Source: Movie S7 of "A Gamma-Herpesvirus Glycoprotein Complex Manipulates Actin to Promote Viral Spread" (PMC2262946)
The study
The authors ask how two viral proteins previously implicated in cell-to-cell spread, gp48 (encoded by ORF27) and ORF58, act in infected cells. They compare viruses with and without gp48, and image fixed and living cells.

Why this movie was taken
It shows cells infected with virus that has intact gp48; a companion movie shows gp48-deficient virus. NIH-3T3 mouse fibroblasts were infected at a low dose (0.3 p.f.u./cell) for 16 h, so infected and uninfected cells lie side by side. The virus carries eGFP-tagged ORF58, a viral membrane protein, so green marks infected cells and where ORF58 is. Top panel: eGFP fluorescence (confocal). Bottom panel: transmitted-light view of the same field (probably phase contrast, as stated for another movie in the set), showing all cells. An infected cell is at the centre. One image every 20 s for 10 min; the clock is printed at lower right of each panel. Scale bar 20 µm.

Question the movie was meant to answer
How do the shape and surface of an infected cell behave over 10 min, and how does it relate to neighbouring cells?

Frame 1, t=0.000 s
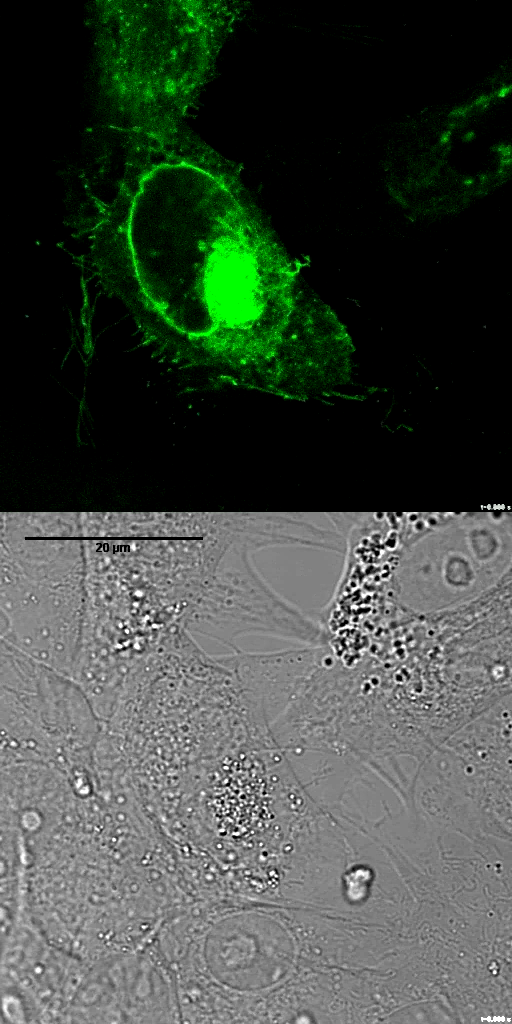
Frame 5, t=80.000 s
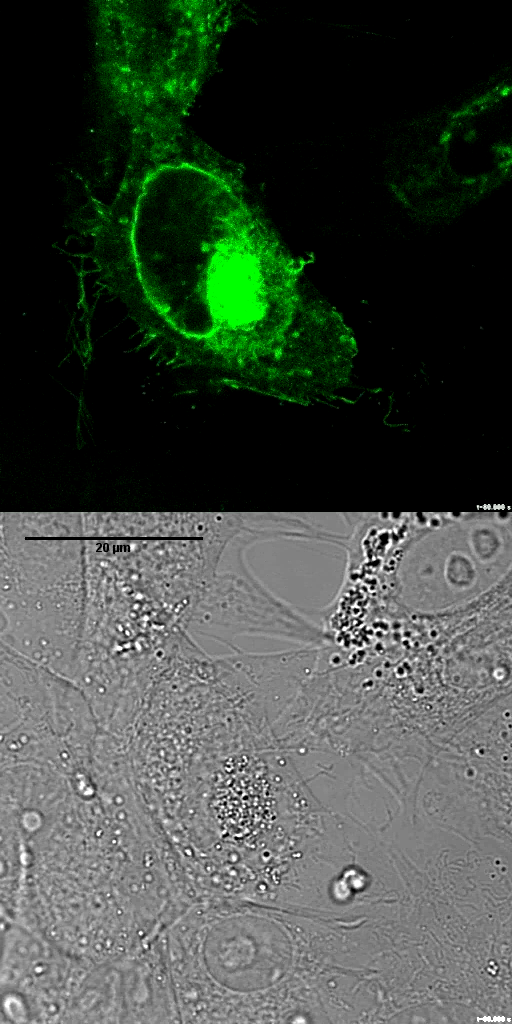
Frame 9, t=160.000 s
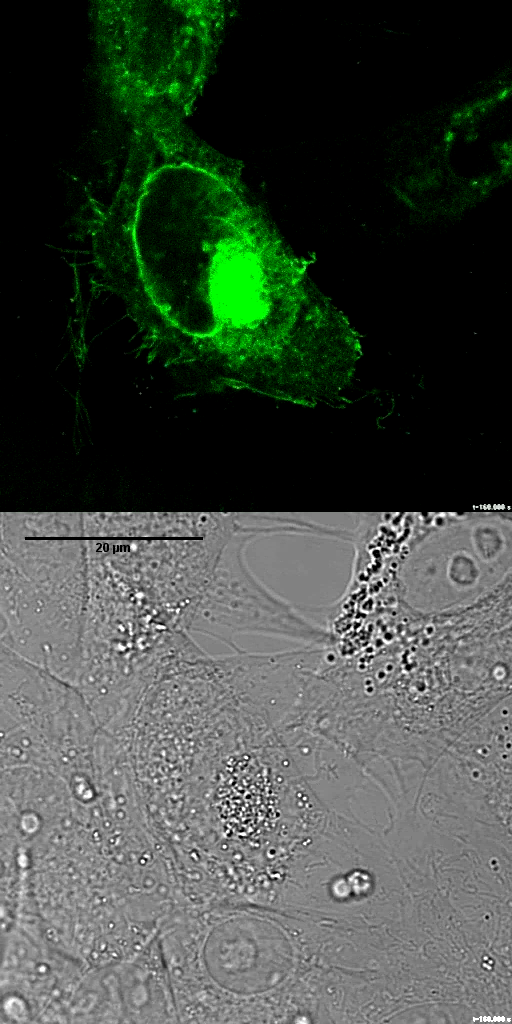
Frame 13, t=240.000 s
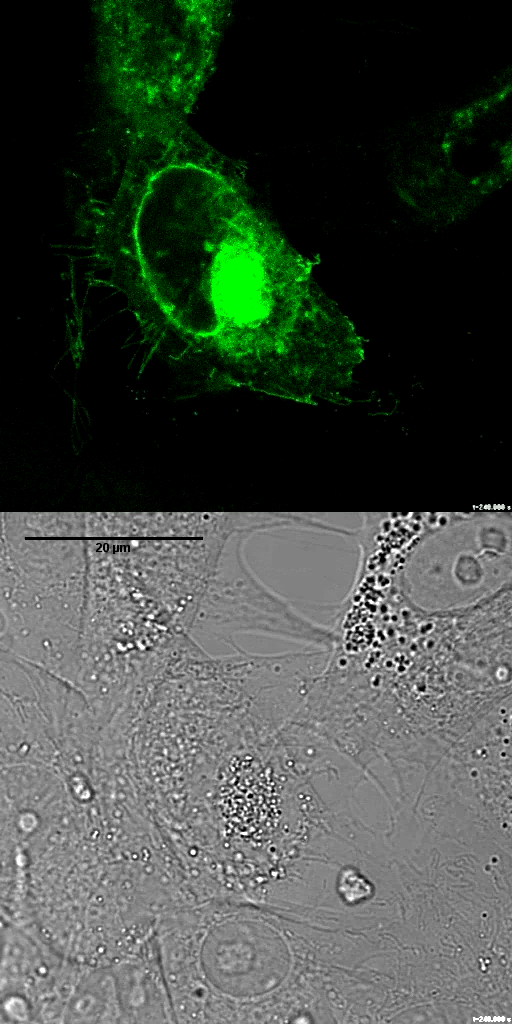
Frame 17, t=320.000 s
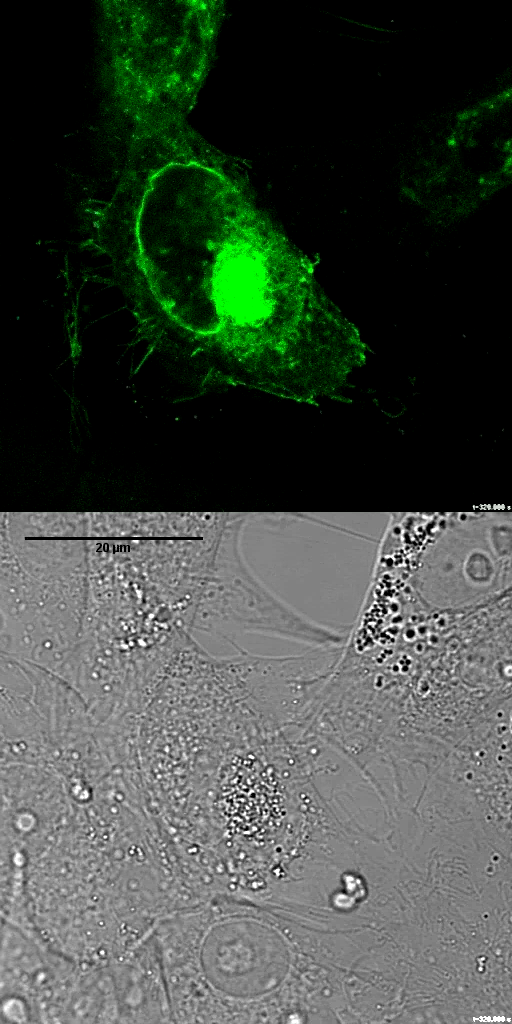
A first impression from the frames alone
Thin ORF58-bearing processes constantly grow, bend, branch and fade on a cell body that hardly moves. Seen: fingers and spikes change within tens of seconds. They splay by frame 5, a spike below the nucleus jumps about 2 µm near frames 11-12, a bottom-edge spike advances about 2 µm over frames 18-20, and parallel fingers appear by frames 29-31. The nucleus shifts only about 1.5 µm in all. Known: these speeds fit actin-driven filopodia. Inference: with gp48 intact, the infected surface is held in a highly protrusive state that could present ORF58, and perhaps virions, to neighbours. Infected-cell specificity is not shown, because unlabelled cells' thin processes cannot be seen in the fluorescence.

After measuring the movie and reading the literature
Infected cell's thin membrane processes keep moving
A herpesvirus-infected mouse cell constantly extends, bends and pulls in fine membrane threads while its body creeps less than 2 µm in ten minutes; the authors' paper already describes this, and in this one cell two threads on one side lengthened while the cell and a neighbouring strand moved apart.

What cannot be tested here comes first. This movie has no actin marker and no label on uninfected cells' membranes, and in the gp48-deficient companion the ORF58 label itself needs gp48 to reach the surface. Cause and infection specificity therefore rest on the paper's fixed-cell experiments.

What is seen is real. In one infected fibroblast, fine ORF58-labelled processes change shape within tens of seconds while the nucleus creeps about 1.5 µm in ten minutes. All four named events are present, two with corrected timing. A spike below the nucleus advances about 2 µm in 20 s. A bottom-edge spike advances about 2 µm, over frames 14 to 20 rather than 18 to 20. Splaying is visible by frame 5, and the parallel fingers build from about frame 24. Splicing, focus loss and stage drift do not explain this. 

Moving fine processes recur in both other gp48-intact movies opened, S5 and S1, and discrete ones are not seen in the single gp48-deficient movie, S6. My overlap measure did not show a clear difference in turnover between S6 and this movie, so faster turnover due to gp48 is not supported by it.

Not all lengthening need be growth. The strand at left moves 2.4-2.8 µm away while the nuclear rim moves 1.6-1.7 µm the other way. Two of two strand-side processes I measured lengthen meanwhile, 4.3 to 6.5 µm and 2.3 to 4.5 µm. At three usable time points one tether's total signal stayed level as it lengthened, as stretching predicts; seven traces failed, and the other process did not decide. The margin retreats in some rows and not in others. Stretching is thus a plausible contributor in this cell, no more.

The finding is in the source paper. Its abstract says the infected surface became highly motile, and the S5 legend calls the membrane mobile and even pulsatile. Figure 4B shows what looks like this cell, with its strand side boxed, although the stills do not match the movie at the printed times and probably come from an adjacent sequence. The paper supplies the mechanism: actin cores, gp48's cytoplasmic tail, RhoA, and sufficiency in transfected cells. It states that the fronds differ from filopodia, and dominant-negative Cdc42 had no effect, so that label is not supported; the actin and neighbour-contact inferences are. A review repeats the result for MHV-68 and EBV. What remains is a small refinement in one cell, and interest is low.

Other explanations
1. Passive stretching or retraction fibres on the strand-facing side. For: strand and nucleus separate by about 4 µm; 2 of 2 strand-side processes measured lengthen as their ends part; at the only 3 of 10 time points where the tracing followed the tether, its length rose 3.9 to 4.7 to 6.0 µm while integrated signal stayed 923, 956, 875, as stretching without added label would give. Against or weak: 7 of 10 tether traces detoured and are unusable, so the signal test is n=1 tether; ends were hand-set; the finger's integrated signal scatters between 2,675 and 5,551 with no trend and does not decide; margin retreat is absent in rows 305-315. It also cannot explain the 2 µm jump in 20 s. About 55% as a contributor; under 10% as the whole.
2. Processes tilting through a thin confocal plane. For: single plane, fading segments, abrupt brightening between frames 11 and 12. Against: progressive advance over frames 14-20. No z-stack, so untestable. About 50% as a contributor to the jump; about 5% as the whole.
3. Ordinary uninfected-fibroblast filopodia. Untestable in this movie (neighbours' processes unlabelled). Against: the paper's CD8α comparison and gp48-null cells. About 10%.
4. Noise, drift, bleaching or splicing: under 2%.

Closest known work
PMC2262946 (opened; source): same virus, cells, claim and mechanism, and apparently the same cell in Fig 4B. What is left: numbers for a few events and the separation of strand and cell, in one cell. 
PMC3185701 (opened at passages): review stating that gp48/ORF58 of MHV-68 and BDLF2/BMRF2 of EBV trigger cell projections through Rho GTPase signalling, citing the source and Loesing 2009 (not opened). 
PMC3369929 (opened at passages): HIV-infected dendritic cells with filopodia that pivot and contact T cells; same idea of moving processes presenting virus; differs in virus, cell and Diaph2 dependence, and arc speeds did not differ between infected and uninfected cells.

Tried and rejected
Stage drift as the cause: rejected, displacement differs in sign across the field. A check (stabilised analysis) printed no numbers and is unused; its overlay showed false skeletons in the dim right-hand cell. Automatic tracking of the bottom spike failed after frame 20 and at frames 11, 30 and 31, and the sub-nuclear spike's later values are unreliable; gridded montages used instead. Automatic tether path failed at 7 of 10 time points by detouring along the bright margin. Overlap in S6 against this movie gives no clear turnover difference. My first draft's statement that Fig 4B samples this movie at four times was wrong or at least unproven and is withdrawn.

